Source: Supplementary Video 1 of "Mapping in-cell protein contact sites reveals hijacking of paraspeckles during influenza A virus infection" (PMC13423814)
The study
The authors map contacts between influenza A virus proteins and host proteins inside infected human lung epithelial cells, using in-cell cross-linking mass spectrometry, and follow up selected host proteins by imaging and functional tests.

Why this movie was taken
It follows two host nuclear proteins, NONO and SFPQ, in living A549 cells with or without infection. NONO and SFPQ are core proteins of paraspeckles, membraneless nuclear bodies built around the RNA NEAT1_2. The cells stably overexpress mEGFP-NONO or mEGFP-SFPQ; the grey signal is mEGFP, and there is no virus marker. Two panels side by side: mock-infected (left) and infected with A/WSN/33 (H1N1) at MOI 3 (right, "inf"). The NONO pair (labelled S1, S2) opens the file and the SFPQ pair (S3, S4) closes it. Spinning-disk confocal, maximum-intensity projections, one image every 40 min. The printed clock reads 04:00 h in the first frame and 22:00 h in the last; it is probably time after infection and probably restarts for the SFPQ pair (both unsure). Scale bars 10 µm.

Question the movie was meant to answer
Where are NONO and SFPQ in the cell over time, and does their distribution differ between mock-infected and infected cells?

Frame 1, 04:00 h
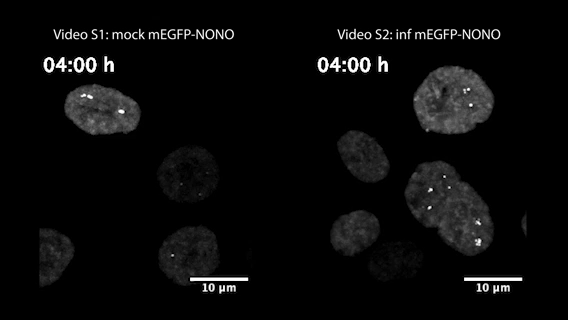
NONO works in the nucleus of these lung epithelial cells as an RNA- and DNA-binding protein, usually paired with SFPQ. Most of it is spread through the nucleoplasm, where it takes part in transcription and RNA processing. A fraction coats NEAT1_2 as this long RNA is transcribed, and the RNA-protein complexes condense into paraspeckles, often near the NEAT1 gene. Influenza A transcribes and replicates its genome in this same compartment, drawing on host RNA polymerase II transcripts for capped primers, so the experiment asks whether infection redistributes NONO.

At 04:00 h, mEGFP-NONO is nuclear in both conditions: diffuse signal fills the nuclei and the cytoplasm stays dark. Several nuclei also hold a few compact, bright foci, probably paraspeckles, although NEAT1_2 is not labelled. Mock nuclei show about one to three, while some nuclei in the infected culture carry several, including clusters in the lower of two touching or overlapping nuclei. Other nuclei there have none. With so few cells and unequal reporter expression, this difference could precede infection. If the clock counts from infection, viral RNA synthesis should be under way, but without a virus marker no individual cell can be called infected. NONO has not visibly left the nucleus.

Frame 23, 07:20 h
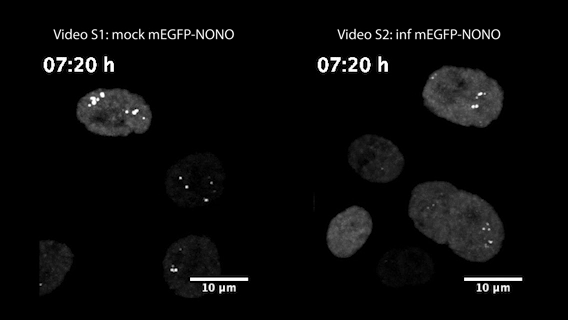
NONO gathers into more and brighter foci in both cultures at first, and then the infected culture starts losing them while mock nuclei go on gaining. The upper mock nucleus goes from about three foci to two clusters, and the two mock nuclei below it gain brighter foci. In the infected culture the touching pair brightens its foci until about 05:20, and the top nucleus adds new ones up to about 06:00. Assembly thus outpaces turnover in both conditions early on, perhaps because handling or imaging stress raises NEAT1_2; influenza infection itself is reported to raise NEAT1 (PMC11086011).

The pair's upper nucleus then loses nearly all of its foci over two hours, while the lower one keeps smaller ones. The top infected nucleus still holds clear foci at about half their peak signal, so cells differ in timing. Paraspeckles elsewhere depend on NEAT1_2, and influenza can make this RNA undergo splicing that probably spoils it as a scaffold (PMC9591066); cleavage by viral PA-X, which lowers another nuclear RNA, MALAT1 (PMC4744033), is another guess. NONO stays nuclear, so the fading foci more likely reflect release into the nucleoplasm than export.

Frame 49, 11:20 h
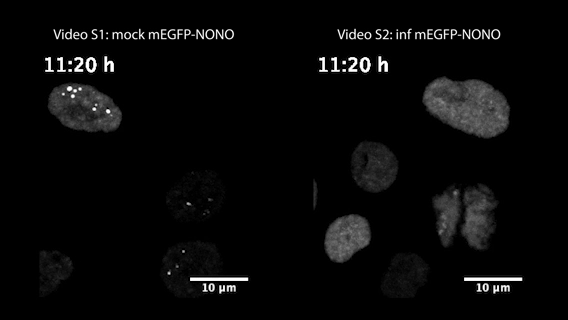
NONO foci have now dissolved in nearly every nucleus of the infected culture, while mock nuclei keep theirs. The touching pair loses its last foci by about 08:40; the top nucleus dims more gradually, becoming essentially diffuse by 11:20. Their nucleoplasmic signal persists, so NONO is probably released in place. Mock foci regroup but persist even though the diffuse mock signal itself dims, arguing against bleaching as the main cause of loss. The staggered loss fits cells reaching a threshold at different times, probably as usable NEAT1_2 scaffold runs short, though direct viral disruption of NONO–RNA binding is possible.

Between 10:40 and 11:20 the touching pair becomes two compact, ragged, parallel bodies separated by a gap, and one already carries a few faint foci. Together they hold only about half of the pair's earlier NONO signal. This fits late anaphase or telophase, with the rest of the NONO diluted through the cytoplasm after the nuclear envelope broke down, so the "pair" may have been one cell with a lobed nucleus or two nuclei. Division would have had to reach this stage within one 40-min interval, and infection-induced nuclear collapse with leakage is the alternative. Its earlier foci disappeared over two hours before this, so division alone does not readily explain their loss.

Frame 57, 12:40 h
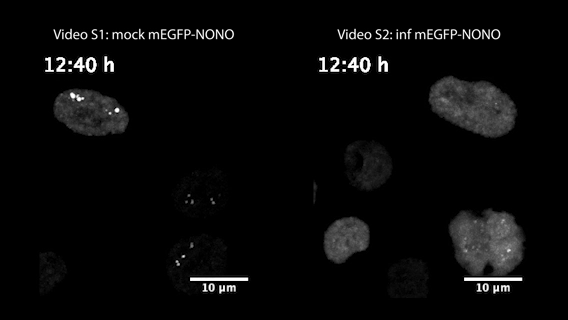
The touching pair in the infected culture is rebuilding nuclei and assembling NONO foci. Its two ragged bodies are compact at 12:00, then swell into broad, smoother-edged lobes pressed together by 12:40, with many small foci in both. Their combined NONO signal, about half the earlier level at 11:20, climbs back to roughly its former total. Re-import of dispersed NONO into re-forming daughter nuclei would do this, whereas terminal collapse would not, so division is favoured, although chromosome separation was not captured. In other cells, paraspeckles re-form once transcription resumes after mitosis, so renewed NEAT1_2 synthesis probably seeds these foci; NONO caps around re-forming nucleoli are an alternative.

The foci, only faint spots in one body at 11:20, show that this cell can still assemble NONO. It is therefore weak evidence for lasting, virus-driven loss and may even be uninfected.

The other infected nuclei stay essentially diffuse and their NONO remains nuclear. Mock foci persist, and those in the upper nucleus draw into tighter clusters, perhaps by fusion, though projection can make separate foci overlap.

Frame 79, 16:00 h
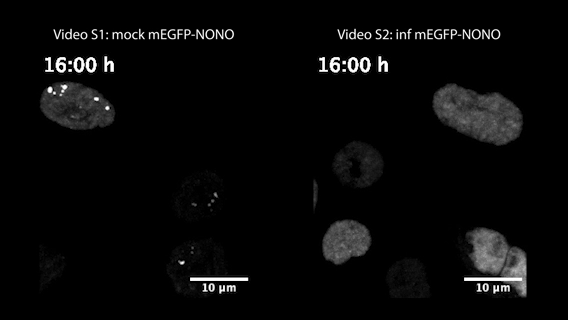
The re-formed NONO foci in the touching pair fail to persist: only faint specks remain by 13:20 and none by 14:00. NONO disperses within each body, so these assemblies were short-lived, perhaps because the supply of usable NEAT1_2 was too small. This weakens my earlier suggestion that the cell's recovery argued against virus-driven loss, though early-G1 remodelling remains possible.

The two bodies are now divided by a thin, sharp gap, and dark ovals grow clearer inside them. At about 2–4 µm these are probably nucleoli, which largely exclude NONO. The fully visible body then shrinks and brightens, keeping its indented outer edge. Early-G1 daughter nuclei usually expand, so infection-related damage or compaction regains weight; reorientation in this projection could contribute. From about 15:20 a very faint haze appears just outside it, either a little NONO escaping the nucleus or an out-of-focus neighbour.

The other infected nuclei stay diffuse, with no sign of export. Mock nuclei keep bright foci: the upper nucleus's clusters loosen, while in the lowest several foci give way to one bright body, probably through fusion.

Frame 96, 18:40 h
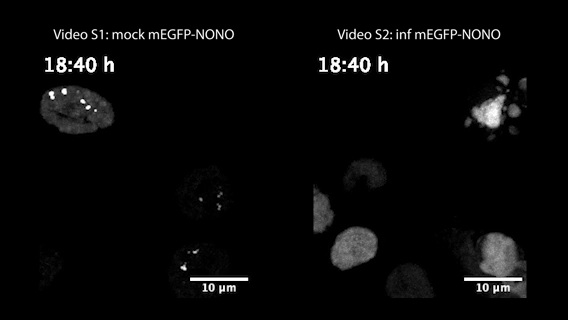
The top nucleus in the infected culture collapses and breaks apart, most likely by apoptosis, which influenza A commonly triggers late in infection. It is still broad and smooth-edged at 17:20. By 18:00 it is contracted, ragged and has lost about two-fifths of its NONO signal, and by 18:40 a dense, bright core 5–6 µm across is surrounded by separate rounded bodies. Some NONO has probably spilled out as the nuclear envelope failed, too dilute to see, while the rest is concentrated by nuclear condensation and carried into fragments or blebs. Ordinary mitosis fits less well, but without a DNA or caspase marker the death pathway is unproven. Its foci had dissolved by 11:20, over six hours earlier, so paraspeckle loss is not simply a product of this collapse.

Beside the touching pair, the faint haze becomes stronger and wider while the fully visible nucleus rounds up and loses its clear nucleolar ovals. This may be NONO leaking into the cytoplasm, though an out-of-focus neighbour could explain it. In the dim infected nucleus the dark hollow opens to the margin and leaves a fading crescent, through lost NONO or movement out of the imaged depth. The other intact infected nuclei stay diffuse, while mock nuclei remain intact with shifting but persistent foci.

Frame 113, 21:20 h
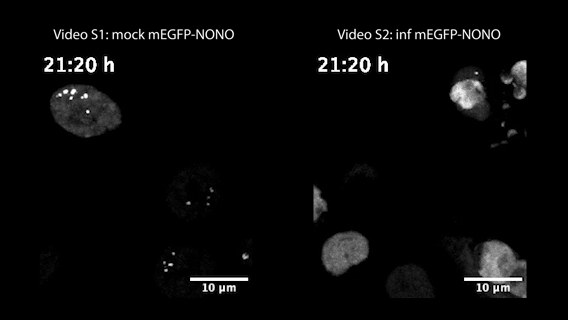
The collapsed cell in the infected culture continues to break up, much as expected for late apoptosis. Its NONO-rich core stays 5–6 µm across but rounds up and develops dark patches, while small fragments scatter away. A roughly 5 µm sphere, with NONO in a rim and an inner crescent perhaps displaced by condensed chromatin or a vacuole, comes into view at the edge of the field; it may be a large apoptotic body from this cell or part of an unseen neighbour. Faint rounded lobes, clear around the core from 19:20, probably hold NONO that escaped into residual cytoplasm or blebs. This is the movie's clearest extranuclear NONO, but it reflects disintegration rather than regulated export.

The dim infected nucleus, already a crescent, almost disappears by 21:20, through either NONO loss or movement out of focus. In the touching pair, dark ovals reappear, so their earlier disappearance should not be read as lasting nucleolar loss; the adjacent haze does not clearly grow, weakening the case for progressive leakage.

The intact infected nuclei still lack foci, whereas mock foci persist and the upper nucleus's clusters rearrange, consistent with ongoing paraspeckle maintenance.

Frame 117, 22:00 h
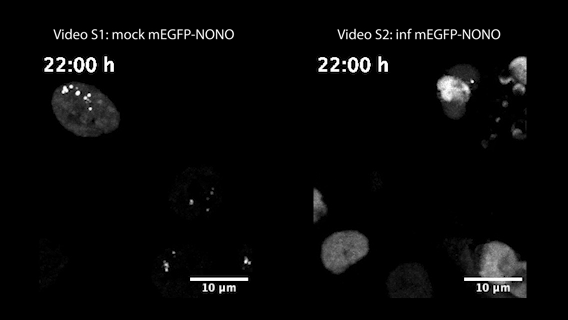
The dying cell in the infected culture keeps its NONO in separate compartments as its remains shift and rearrange. The dense core is still about 6 µm across, and the two dim lobes beside it stay smooth and rounded. A soluble protein would soon wash out of a ruptured cell, so membrane probably still encloses these lobes, which fits apoptosis better than lytic death. A bright dot under 1 µm persists in one lobe; outside the core, it is more likely condensed nuclear debris or aggregate than a paraspeckle. The fragments are still moving, and some of the larger ones at the field edge could come from a second dying cell.

The intact infected nuclei end diffuse and without clear foci, whereas mock nuclei keep regrouping theirs. Over this sequence, then, infected-culture NONO mainly leaves foci for the nucleoplasm, with no clear export from intact nuclei. Few cells and no virus or NEAT1_2 marker leave the cause open. The notched nucleus is now barely detectable, still unexplained.

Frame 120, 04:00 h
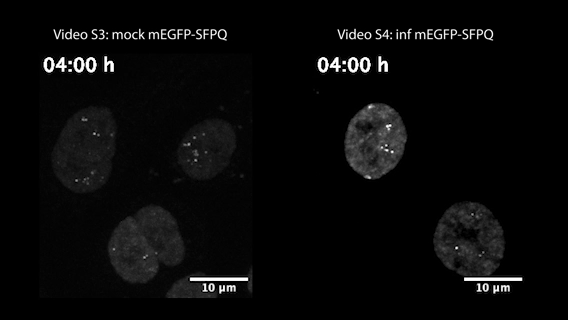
These are different cells now expressing mEGFP-SFPQ, and the clock has restarted at 04:00 h, so nothing here continues the NONO cells' fate. SFPQ is NONO's usual partner; in other work it helps stabilise NEAT1_2, and losing it dismantles paraspeckles. If infection starves or disrupts paraspeckles as a whole, SFPQ should leave its foci as NONO did; if NONO alone is displaced, SFPQ foci could persist.

At this start, SFPQ is nuclear in both conditions, mostly diffuse with small bright foci that are probably paraspeckles. Mock nuclei vary from roughly ten foci to only a few in the cleft or overlapping pair. Both infected-culture nuclei also hold foci: one has two tight clusters plus bright patches at opposite edges, the other a few scattered spots. Their nucleoplasm looks more granular, with dark, probably nucleolar areas that exclude SFPQ, though unequal expression or display contrast could explain this. Faint specks outside mock nuclei are too weak to call cytoplasmic SFPQ.

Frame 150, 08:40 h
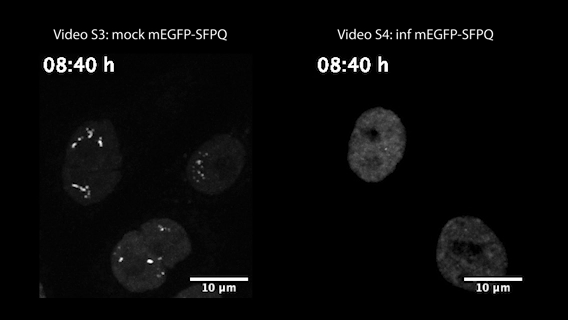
SFPQ is leaving its foci in both nuclei of the infected culture, much as NONO did, while mock cells build theirs up. In the upper infected-culture nucleus, the two tight clusters hold until about 04:40, then thin spot by spot; most of their signal and the edge patches are gone by about 06:40, leaving one faint speck at 08:40. The other nucleus loses its scattered spots to near nothing over the same hours. SFPQ stays nuclear and its nucleoplasmic pattern becomes smoother, with dark, probably nucleolar areas still excluding it. Release in place therefore fits better than export.

Losing both partners within the same few hours, though in different cells, favours collapse of whole paraspeckles over selective displacement of NONO. Loss of usable NEAT1_2 is a plausible cause but untested here: influenza is reported to raise this RNA yet also to induce splicing likely to spoil it as a scaffold (PMC9591066).

In the upper-left mock nucleus, small spots grow into bright, chain-like clusters, and the cleft pair also gains larger foci. NEAT1_2 production probably exceeds turnover there, again perhaps through imaging stress; the right-hand nucleus changes little.

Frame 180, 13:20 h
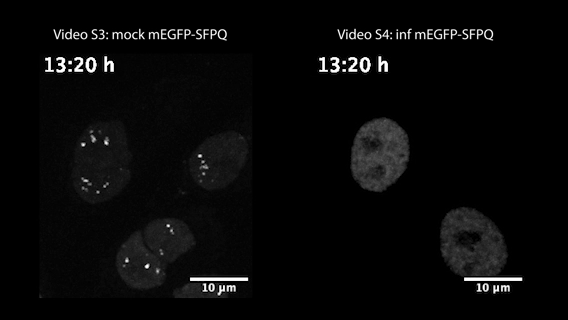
SFPQ stays dispersed through the nucleoplasm of both infected-culture nuclei, with no lasting recovery of foci over nearly five hours. The upper nucleus shows only one or two faint specks, under about 0.5 µm, which change position between 08:40 and 12:00 and are gone by 13:20. The lower nucleus makes a small focus at 09:20 and a clear, slightly elongated one at 10:00, which is gone by 10:40. These may be residual or abortive paraspeckles that form on too little usable NEAT1_2 to grow or last, though noise could produce the faintest of them. Both nuclei keep their size, smooth outline and dark, probably nucleolar areas, so foci are lost without visible nuclear collapse. SFPQ has not visibly reached the cytoplasm.

Mock nuclei maintain their foci while rearranging them. Chain-like clusters in the upper-left nucleus loosen into separate spots at both ends, and by 13:20 the right-hand nucleus carries fewer, brighter foci, perhaps through fusion or overlap in projection. The cleft pair becomes divided by a continuous dark line, which favours two adjoining nuclei or deeply separated lobes. Its foci persist on both sides, and no mitotic condensation is seen.

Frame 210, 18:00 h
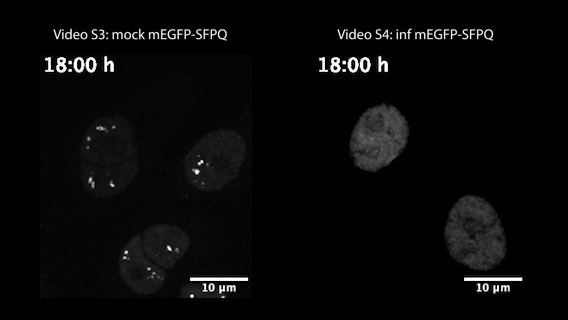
The dark, probably nucleolar areas that had excluded SFPQ become shallower in both infected-culture nuclei, while SFPQ foci remain absent. In the lower nucleus SFPQ in the central area rises from about half to 70% of the nucleoplasmic level between 15:20 and 17:20 and then holds. In the upper nucleus the change comes mostly as a step after 16:40, and both areas are faint by 18:00, when a thin rim just outlines one of them. SFPQ may be entering nucleoli, or the nucleoli may be shrinking or breaking up. Alternatively, a nucleus that thickens as its cell rounds up would place more SFPQ above and below them in this projection. The upper nucleus does become about a tenth smaller and more tilted, but the lower one does not shrink; both brighten together at 17:20, so a shared focus shift may contribute.

No bright SFPQ caps form around these areas. In other cells, drugs that block transcription often send paraspeckle proteins into such caps, so a general shutdown of that kind is not supported here. SFPQ remains nuclear, without fragmentation.

Mock nuclei keep their paraspeckle-like foci and still rearrange them: the right-hand nucleus ends with two dominant bodies, and both sides of the cleft pair retain foci across an intact dividing line.

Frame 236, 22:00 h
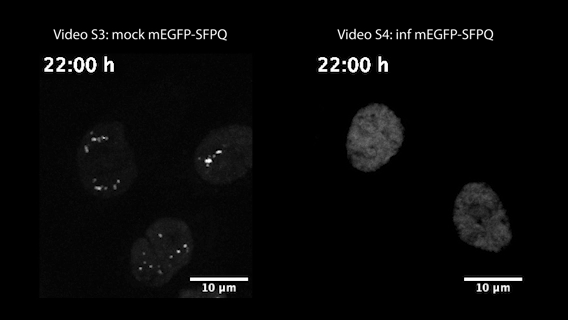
SFPQ appears to collect weakly in or on the nucleolar areas of the upper infected-culture nucleus. From 18:40 both areas hold patches slightly brighter than the nucleoplasm, and the lower one, about 1–2 µm across and partly ring-edged, lasts to 22:00, though fainter. A thicker nucleus would fill in a dark area but not readily make it brighter, so this favours SFPQ association over my projection explanation. There are precedents: another paraspeckle protein, RBM14, moves to nucleoli in WSN-infected A549 cells through viral NS1 (PMC6236804), and NONO does so after DNA breaks (PMC11014278). The patches could also be modest nucleolar caps, which softens my argument against transcriptional shutdown. The lower nucleus keeps its dark central area at the same reduced contrast without filling further; it becomes slightly smaller, its SFPQ more granular and its outline a little more irregular, perhaps as chromatin reorganises.

In mock cells, the cleft pair's dividing line shortens to a notch, reviving a single lobed nucleus, though overlap is possible. Its foci become smaller and more dispersed, while the others keep bright clusters.

SFPQ therefore ends like NONO: out of foci but still nuclear in the infected culture. Only two nuclei show this, with no virus or NEAT1_2 marker, so the mechanism stays open.

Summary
NONO and SFPQ work as nuclear partners, shared between a diffuse nucleoplasmic pool and paraspeckles, which condense on NEAT1_2 as it is transcribed and need continuing synthesis. At 04:00 both proteins are nuclear in both conditions, with foci (probably paraspeckles) in many but not all nuclei.

Mock cells build up NONO and SFPQ foci over the first hours, then regroup and keep them to 22:00. Infected-culture NONO foci also brighten until about 05:20–06:00, then fade one nucleus at a time and are nearly gone by 11:20, while most SFPQ focal signal is lost by 06:40 and almost all by 08:40. The proteins apparently disperse within the nucleus. One touching NONO pair, probably dividing, re-forms foci by about 12:40 and loses them by 14:00. Another nucleus, diffuse since 11:20, collapses and fragments at 18:00–18:40, probably by apoptosis.

The simplest explanation is loss of whole paraspeckles, perhaps because usable NEAT1_2 scaffold runs out. Influenza is reported to raise NEAT1_2 but also to induce splicing likely to spoil it (PMC9591066); the movie tests neither.

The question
The movie answers this partly. NONO and SFPQ stay mainly nuclear in intact cells of both conditions, but their distribution within the nucleus diverges: mock cells keep foci, whereas infected-culture cells become diffuse. Fixed-cell work on infected A549 cells saw no significant SFPQ redistribution beyond a small late cytoplasmic increase (PMC3219729), so following live nuclei matters. For NONO, compare 04:00, when three infected-culture nuclei or lobes hold foci, with 12:40 and 21:20; for SFPQ, compare 04:00 with 08:40 and 22:00. NONO outside the nucleus is clear only in the disintegrating cell, and a faint haze beside the touching pair is unresolved. Limits are the few cells (two infected-culture SFPQ nuclei), no virus or NEAT1_2 marker, unequal expression, and some infected-culture nuclei without foci from the start.

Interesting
1. NONO foci reassemble briefly at 11:20–12:40 as the touching pair's ragged bodies swell. Their NONO signal falls to about half at 11:20 and recovers by 12:40, as expected if it dispersed and was re-imported after division. Foci can then form without being sustained. Confidence is high for the foci, moderate for division. Test with labelled histone, a viral-protein reporter and NEAT1_2 RNA FISH.

2. SFPQ forms weak patches in or on formerly dark, probably nucleolar areas of one infected-culture nucleus from 18:40. This could mean nucleolar remodelling, recruitment like that of RBM14 in infected cells (PMC6236804), or modest caps from inhibited transcription. Confidence is low: one nucleus, in projection. Test with a nucleolar marker in optical sections, nascent-RNA labelling and more cells.

3. NONO foci grow in the first hours in both cultures, so the infected cells lose them after an initial gain. Imaging or handling stress may drive this assembly, exaggerating the later contrast. Diffuse NONO meanwhile dims in all mock nuclei but not generally in infected ones. Confidence is high for growth, low for cause; bleaching or focal drift could explain the dimming. Test by varying light dose, with NEAT1_2 FISH on unimaged cells.

